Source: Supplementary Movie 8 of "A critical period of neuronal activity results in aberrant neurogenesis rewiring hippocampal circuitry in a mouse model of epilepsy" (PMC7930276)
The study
The authors use retroviruses to label and manipulate adult-born granule cells of the mouse dentate gyrus, in normal mice and after pilocarpine-induced status epilepticus (a model of temporal lobe epilepsy), and test how activity in these young neurons affects their development.

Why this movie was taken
It is one of a set testing whether the inhibitory designer receptor hM4Di acts on calcium in young neurons. Mice received retroviruses for the calcium indicator GCaMP6f (green, brighter when calcium rises) and hM4Di-mCherry (red, not shown here), then pilocarpine. About 2 weeks later, horizontal hippocampal slices (250 µm) were imaged live by widefield microscopy at room temperature. This movie is from the period when CNO, the drug that activates hM4Di, was in the bath (10 µM); baseline and washout are separate movies. Single green-channel view; the frames do not mark which cells carry hM4Di. Recording was at 2 frames per s, with about 60 s per condition; the movie has 60 frames and no clock, so its exact time step is unsure. Scale bar 30 µm.

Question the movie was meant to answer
Does the calcium signal in these young neurons change while CNO is present, and if so, in which cells and how?

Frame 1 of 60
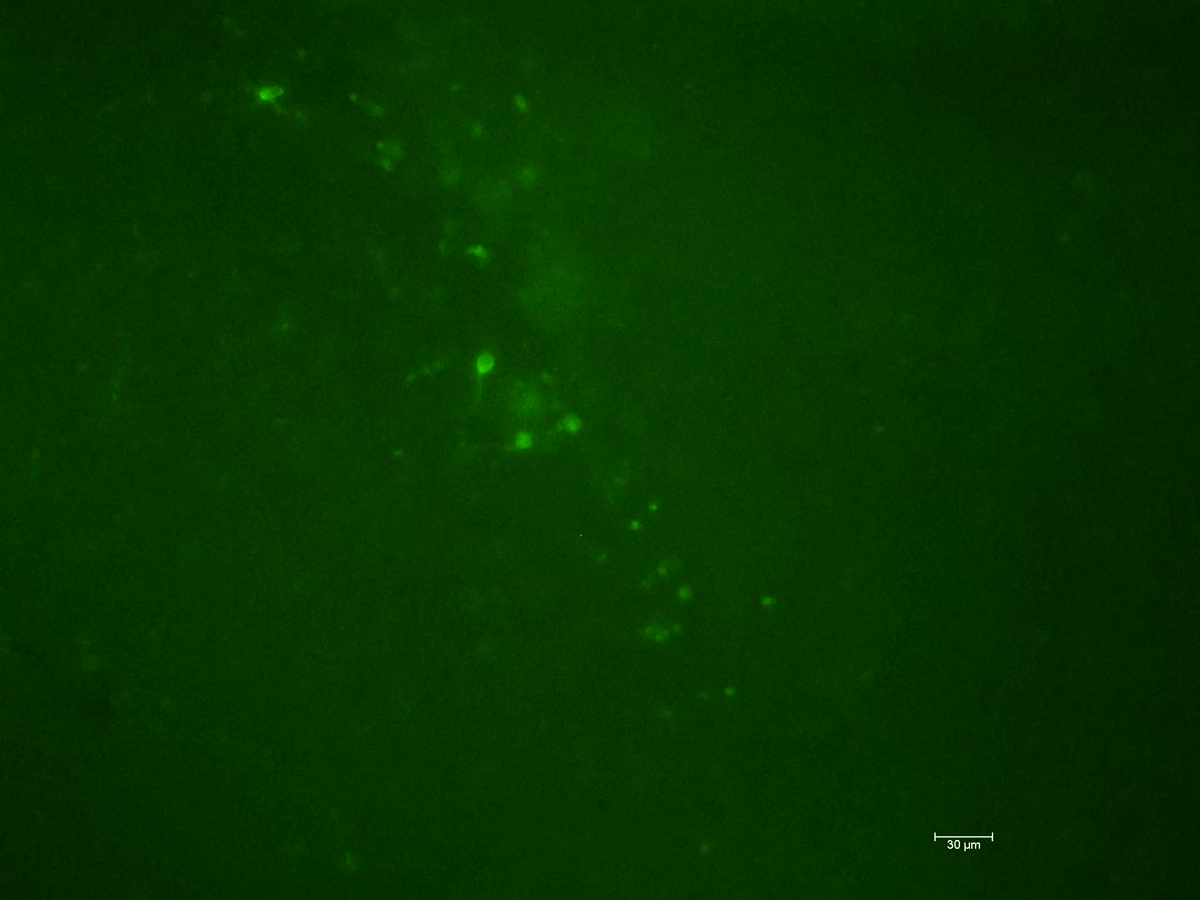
The labelled cells are adult-born granule cells of the dentate gyrus: the retroviruses enter the genome only of dividing cells, so they tag progenitors and their progeny, leaving the surrounding mature granule cells dark. Here they form a loose diagonal band, probably following the subgranular zone and inner granule cell layer. One soma, about 10 µm wide, extends a thin process, which could be a young dendrite or an axon. Blurred neighbours probably lie deeper in the slice.

At about two weeks, such neurons are known to be highly excitable, with high input resistance and often depolarising GABA responses. Depolarisation opens voltage-gated calcium channels, and the entering calcium brightens GCaMP6f. After status epilepticus, the surrounding network may drive them harder.

CNO is already in the bath. hM4Di couples to Gi/o, which in many neurons opens GIRK potassium channels and restrains calcium channels, so cells carrying it should fire less and show fewer or smaller calcium rises. Unmarked cells lacking hM4Di could stay active.

A few somata are bright now and many are faint, but one frame cannot separate calcium from GCaMP6f expression or depth. The test is whether any cell flickers, and without baseline here, quiet cells alone would not prove silencing.

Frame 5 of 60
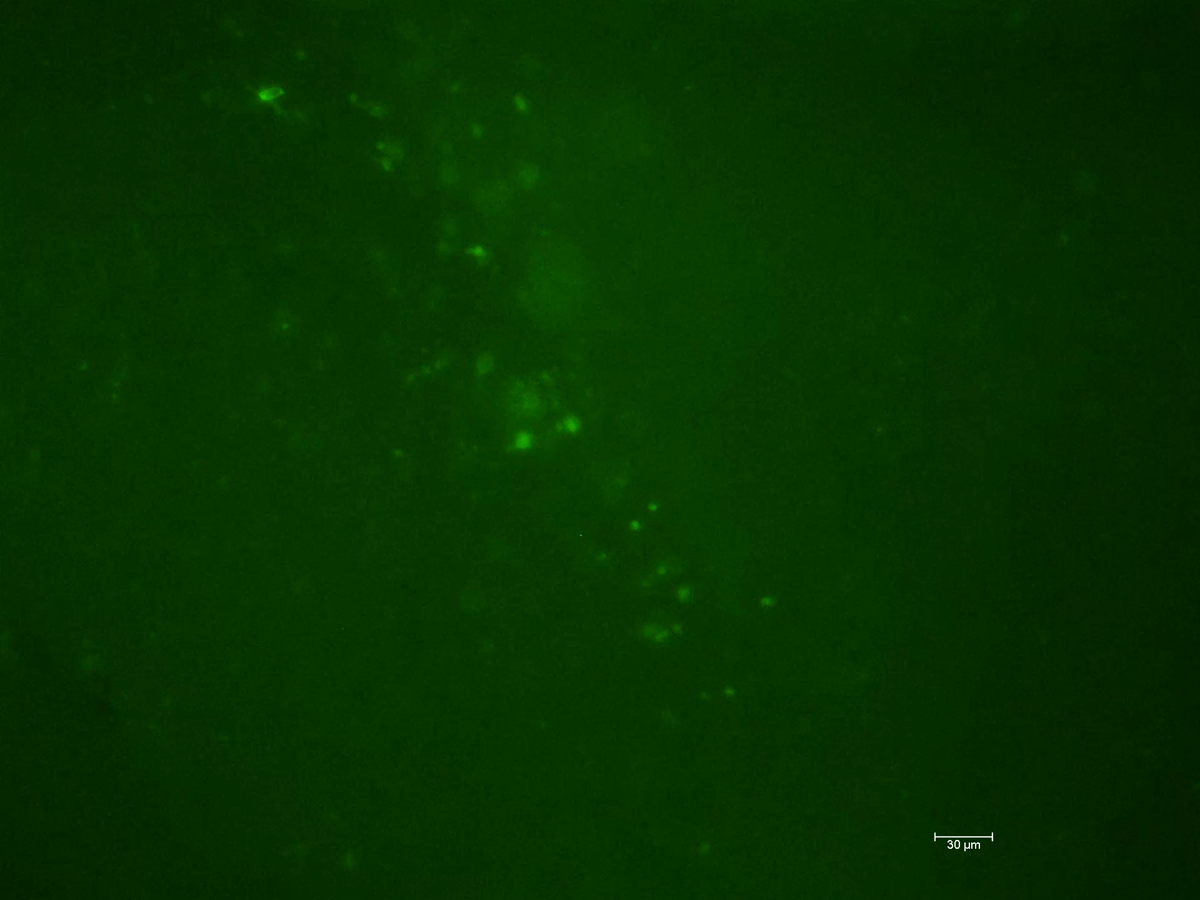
The young neuron with the thin process is clearing a calcium load. Its soma fades step by step across these frames to a faint disc and its process sinks into the background, while the two bright somata nearby hold steady. Bleaching or a focus shift should have affected those neighbours too, so this is most likely the tail of a calcium transient that began before the movie; its rise was not captured. Spikes, probably a burst, would have let calcium in through voltage-gated channels. Pumps and exchangers then remove it, and GCaMP6f releases its calcium. A fall over about 2 to 4 s, depending on the true frame step, is plausible at room temperature.

So at least one cell had recently raised its calcium with CNO present. It may lack hM4Di, or carry it and be incompletely restrained. The steady cells show no transients yet; their brightness may reflect high GCaMP6f expression or sustained high calcium.

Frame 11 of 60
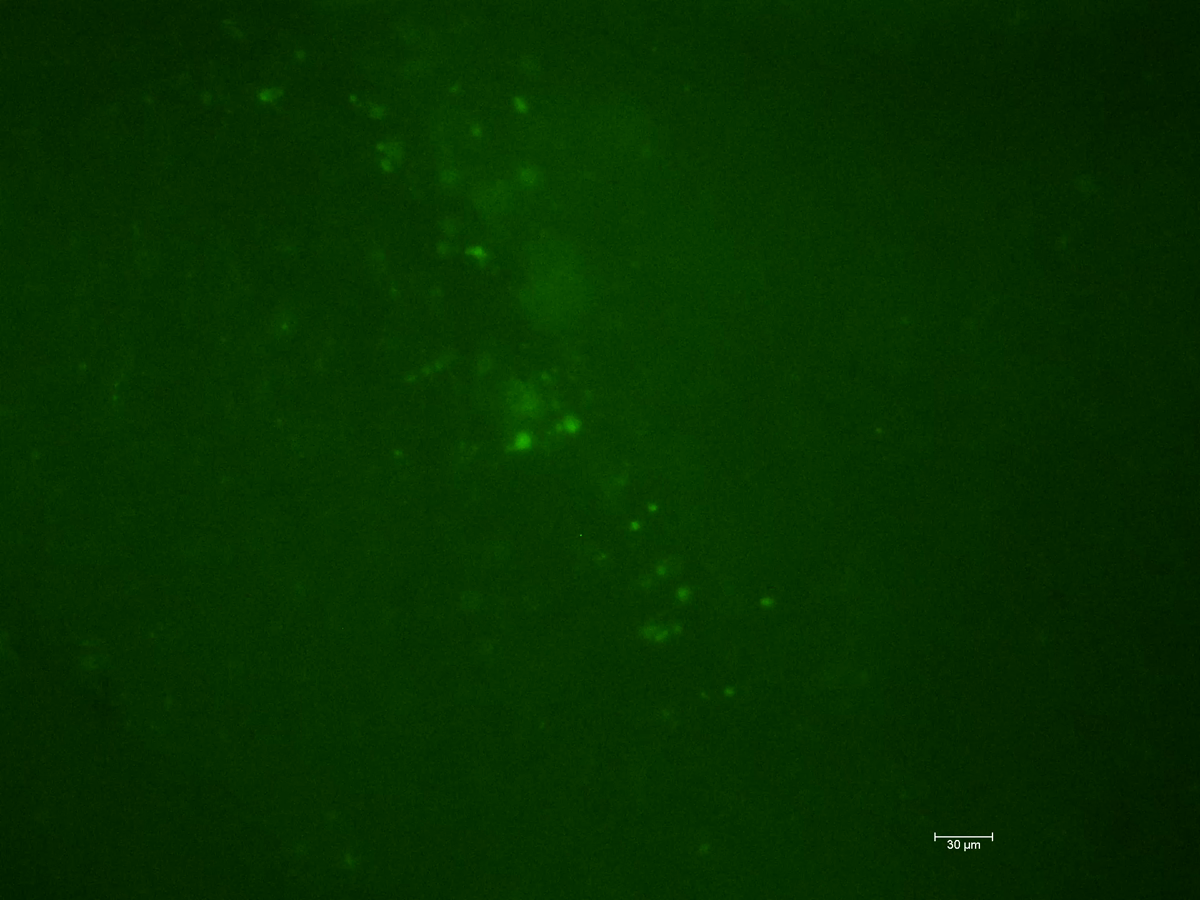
A second young neuron, at the far end of the labelled band, stops holding its calcium high and begins to clear it. Its soma and branching processes have been bright since the first frame and stay so through frame 6, unlike the first cell, which was already falling. The soma then loses about half its signal in three frames (1.5 to 3 s), and its thin process reaches background about a frame earlier. A sustained plateau probably means prolonged firing or a long depolarisation that kept calcium channels open; the drop marks its end. Thin processes should clear first because they have more membrane, and so more pumps, per volume. Nearby labelled cells barely change, which argues against bleaching or a focus shift.

The first neuron finishes its decline over the same interval. The two cells therefore overlapped in high calcium but were released from it at different times, so they do not end one shared discharge together.

One of the two bright somata, the one with a short process at its base, also dips by about 15% in a single frame and recovers in the next two, while its partner holds. This may be the first sign that it is active. No other cell shows a clear rise.

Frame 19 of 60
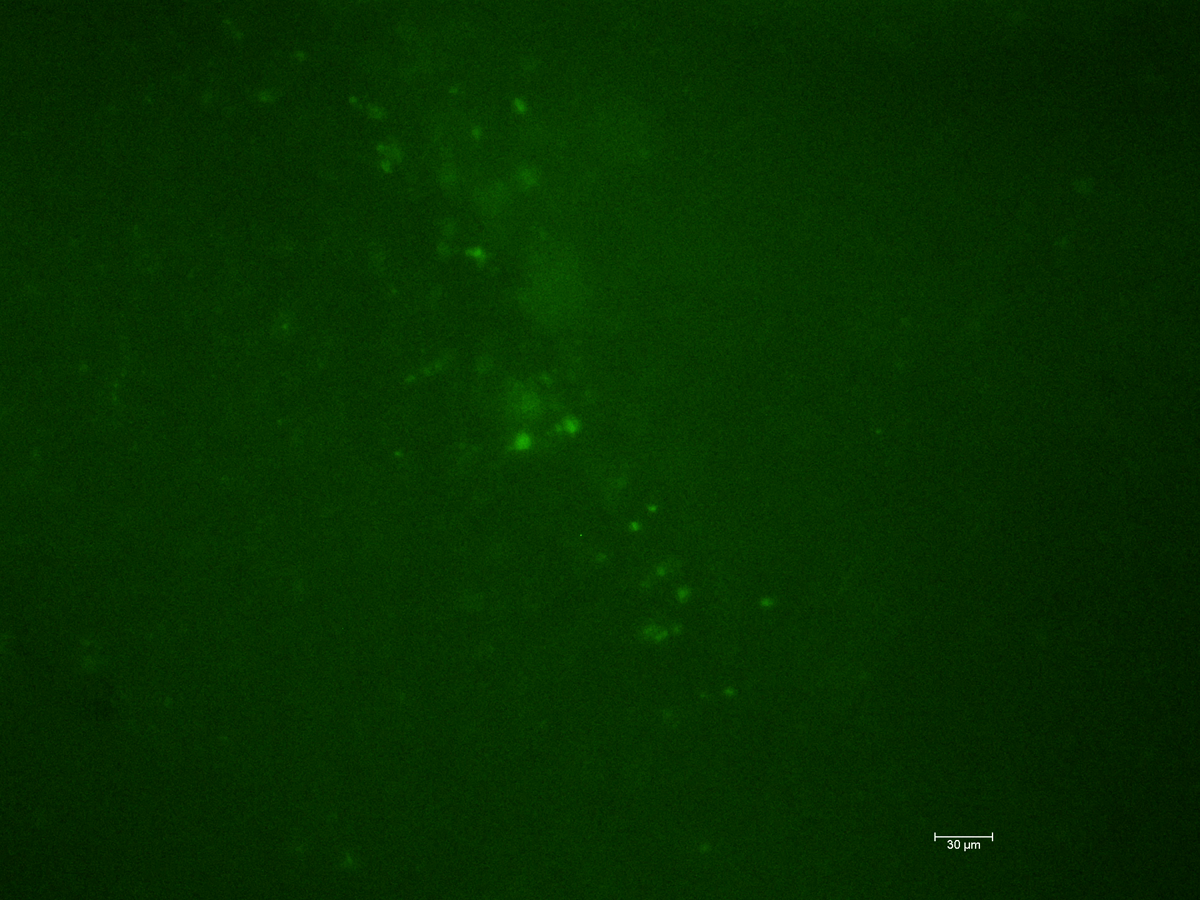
The second young neuron is now in a slow phase of calcium clearance. Its processes are already near background; only the soma remains above it, and what is left halves over roughly 7 frames (about 3.5 to 7 s), compared with about 3 frames during the preceding steep fall. Such a two-phase decline suggests that pumps and exchangers first remove a large load quickly, after which something feeds calcium back. Slow release from mitochondria or other stores that filled during prolonged firing is a likely source, as known in other neurons; weak continued spiking is another.

The bright neuron with the short basal process rises by a few percent to a brief peak at frame 15 and returns within two frames, while its partner does not follow. A rise this small in one cell may be a little calcium entry on top of an already high level, but one swing is weak evidence.

No other labelled cell starts a transient, and the first neuron stays at its resting level. Loss of active cells without replacement would fit hM4Di reducing excitability, but CNO was present throughout and the cells are not identified, so chance silence remains possible.

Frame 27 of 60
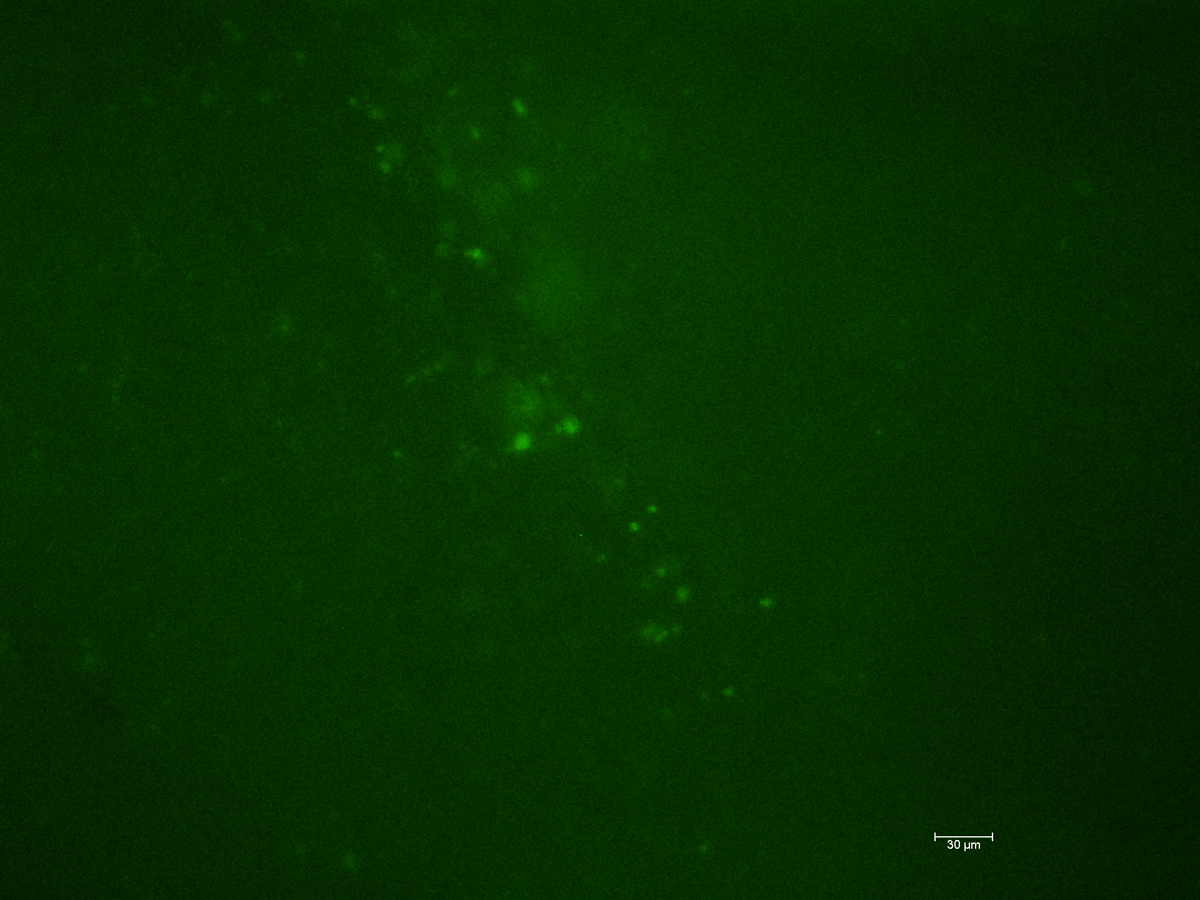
The young neurons are in a quiet stretch. The second cell's remaining calcium drains a little further, leaving its soma barely above background, and the first neuron does not fire again.

The two bright somata have to be judged separately. One holds its level, so strong GCaMP6f expression or a steadily raised calcium level explains it best; the latter can occur in cells stressed by slicing. The other, with the short basal process, wavers by a few percent from frame to frame, only slightly more than its partner in this interval. Its earlier brief dip and peak mean it should not be written off as inert: a cell firing often enough could hold calcium high and show only small ripples.

Quiet in the first two cells is what hM4Di would produce if it keeps them below spike threshold. How it would do so at this age is uncertain: in neonatal CA1 neurons hM4Di blocked transmitter release without hyperpolarising the soma (PMC11489827), so potassium channel opening cannot be assumed in young granule cells. Rare firing in a room-temperature slice would look the same.

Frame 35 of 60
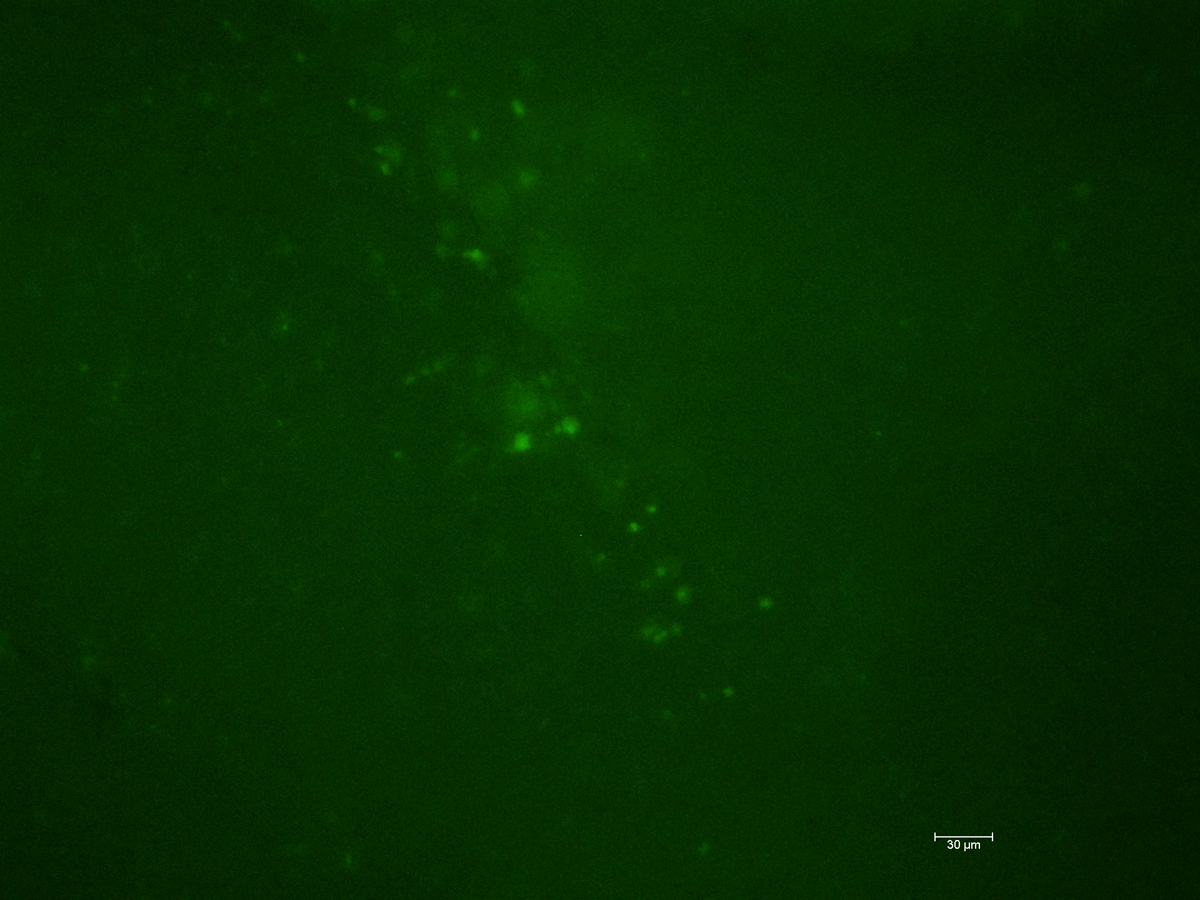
The bright neuron with the short basal process now shows a calcium fluctuation larger than its partner's noise. It loses about 15% of its signal in one frame, climbs back over the next three, and ends swinging up and down. Its process brightens and dims with the soma. The partner a few cell diameters away stays nearly level, so neither lamp flicker, focus nor tissue movement explains it easily. The neuron probably carries a raised calcium level built from repeated entry, and a brief lapse in that entry lets pumps pull the level down.

The other labelled cells stay quiet: neither cell that cleared calcium earlier fires again, and the small bright bodies along the band hold their levels. The cells do not brighten together, so no synchronous discharge recruits them despite the earlier status epilepticus. That says little about unlabelled mature granule cells, and widefield GCaMP6f at this rate could miss single spikes in deep cells.

Activity in one cell beside silence in two others is what a mixture of hM4Di carriers and non-carriers could look like under CNO, but without the receptor label this is a guess.

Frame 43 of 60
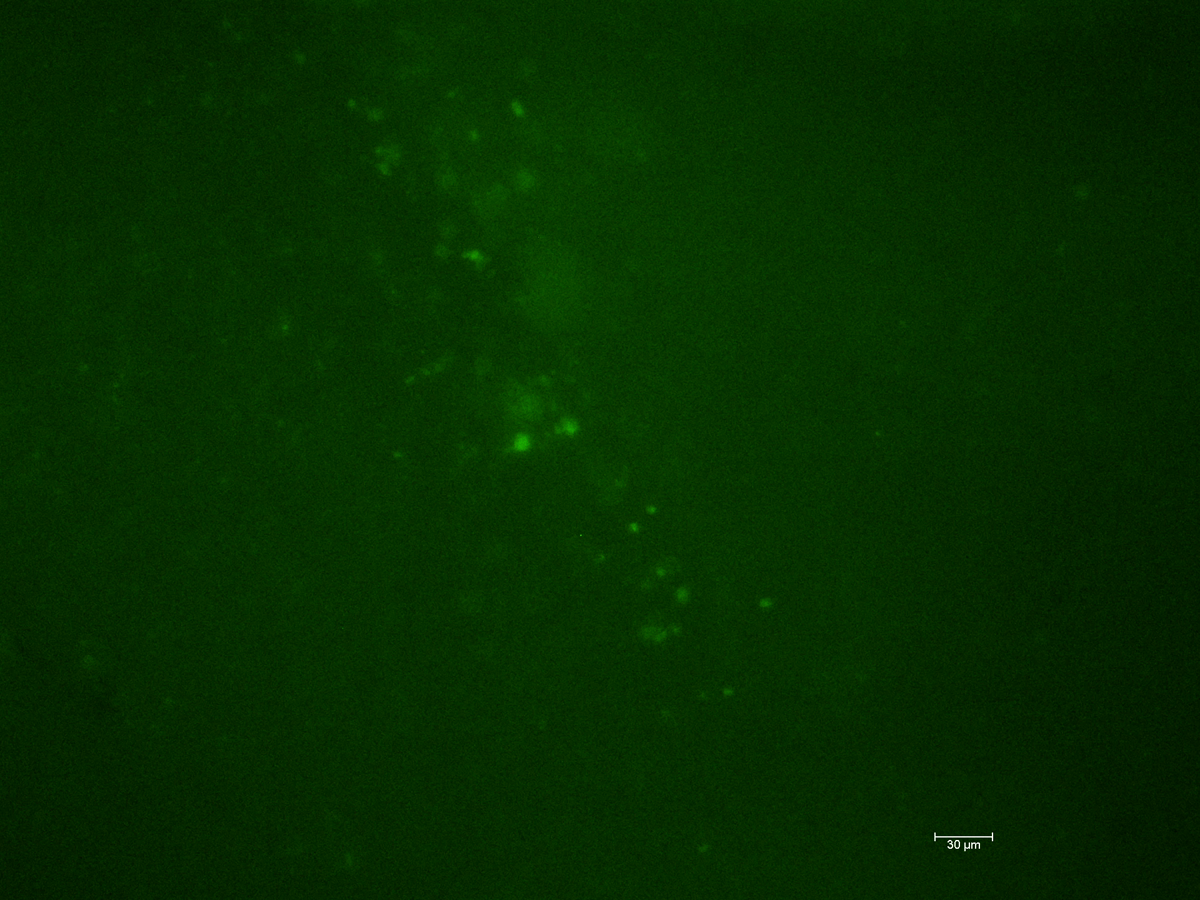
The bright neuron with the basal process keeps cycling its calcium. Its signal starts to alternate, higher in one frame and lower in the next, and the swings widen to about 15% by the end of the interval, with the process following the soma. The partner changes little. Repeated small bursts, each adding calcium that pumps remove before the next, would give this pattern. Very immature rat granule cells also generate spontaneous membrane oscillations through T-type calcium and BK potassium channels that let calcium in (PMC7084234), so an intrinsic rhythm is another possibility. At one sample every 0.5 to 1 s the true rhythm could be faster than it looks.

The two cells that cleared calcium early on remain at rest. Counting from the steep part of the second cell's decline, both have gone more than 12 to 24 s without a new transient, and a large burst in either should have shown.

A long pause after activity could mean that hM4Di keeps carriers from reaching threshold again. It could equally be the gap between rare bursts, which only these cells' own rates without CNO could tell.

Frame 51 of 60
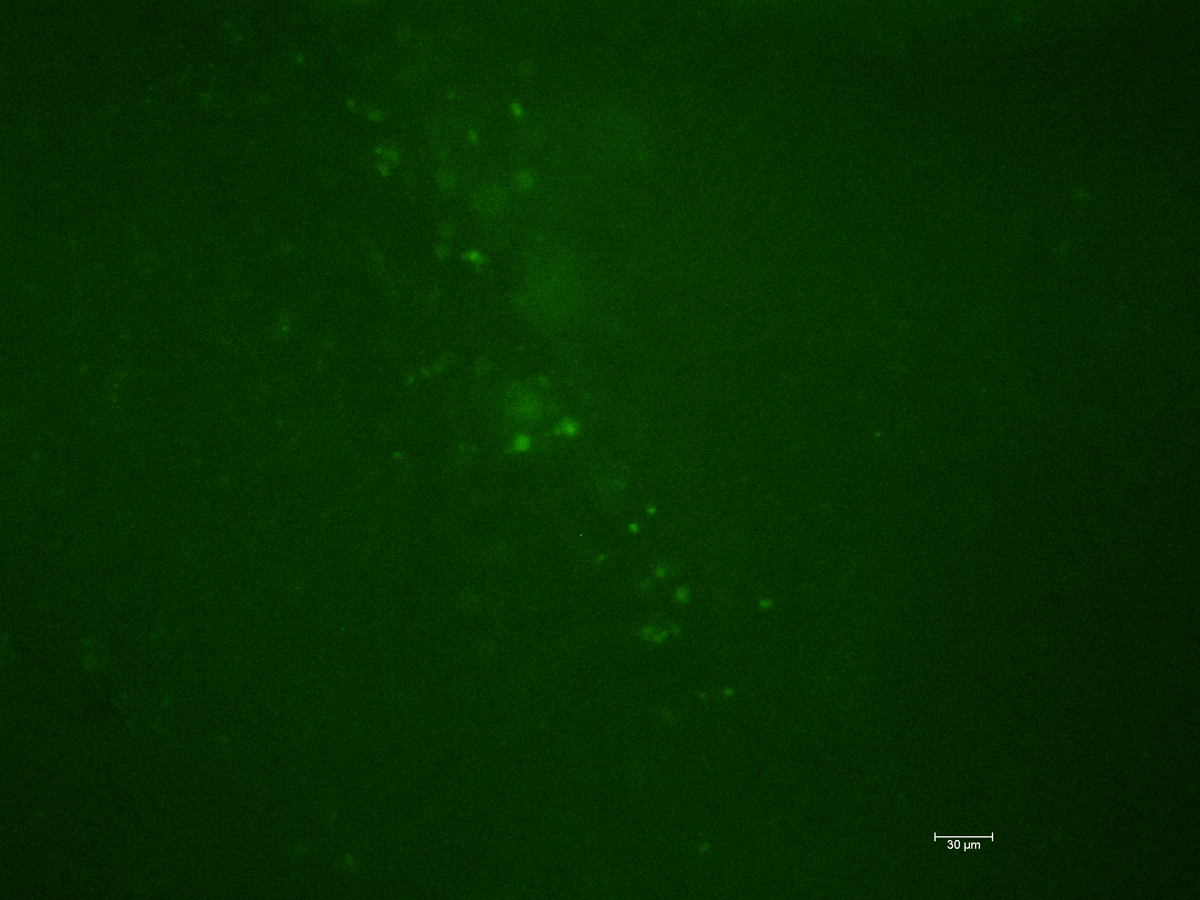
The bright neuron with the basal process is now plainly active with CNO in the bath. Its soma and process rise and fall together almost every second frame (about every 1 to 2 s), by 10 to 20%, while its neighbour stays level. Near the end one expected rise fails to come: the signal falls for two frames in a row to its lowest level so far, nearly 30% below its recent peak. That is how a calcium level kept up by repeated entry should behave, because each missed burst gives the pumps longer to work. It also argues against a recording artefact, which would not skip a beat in one cell alone. Its steady brightness is therefore probably summed activity, at least in part, rather than only strong GCaMP6f expression.

The two cells that cleared calcium early remain silent, now for roughly 16 to 32 s, and no other soma shows a transient. Those cells may carry hM4Di, fire rarely, or be too immature or unhealthy to respond.

One cell cycling beside silent ones shows that CNO does not stop calcium activity across the whole labelled group. The active cell probably lacks hM4Di or is insensitive to it.

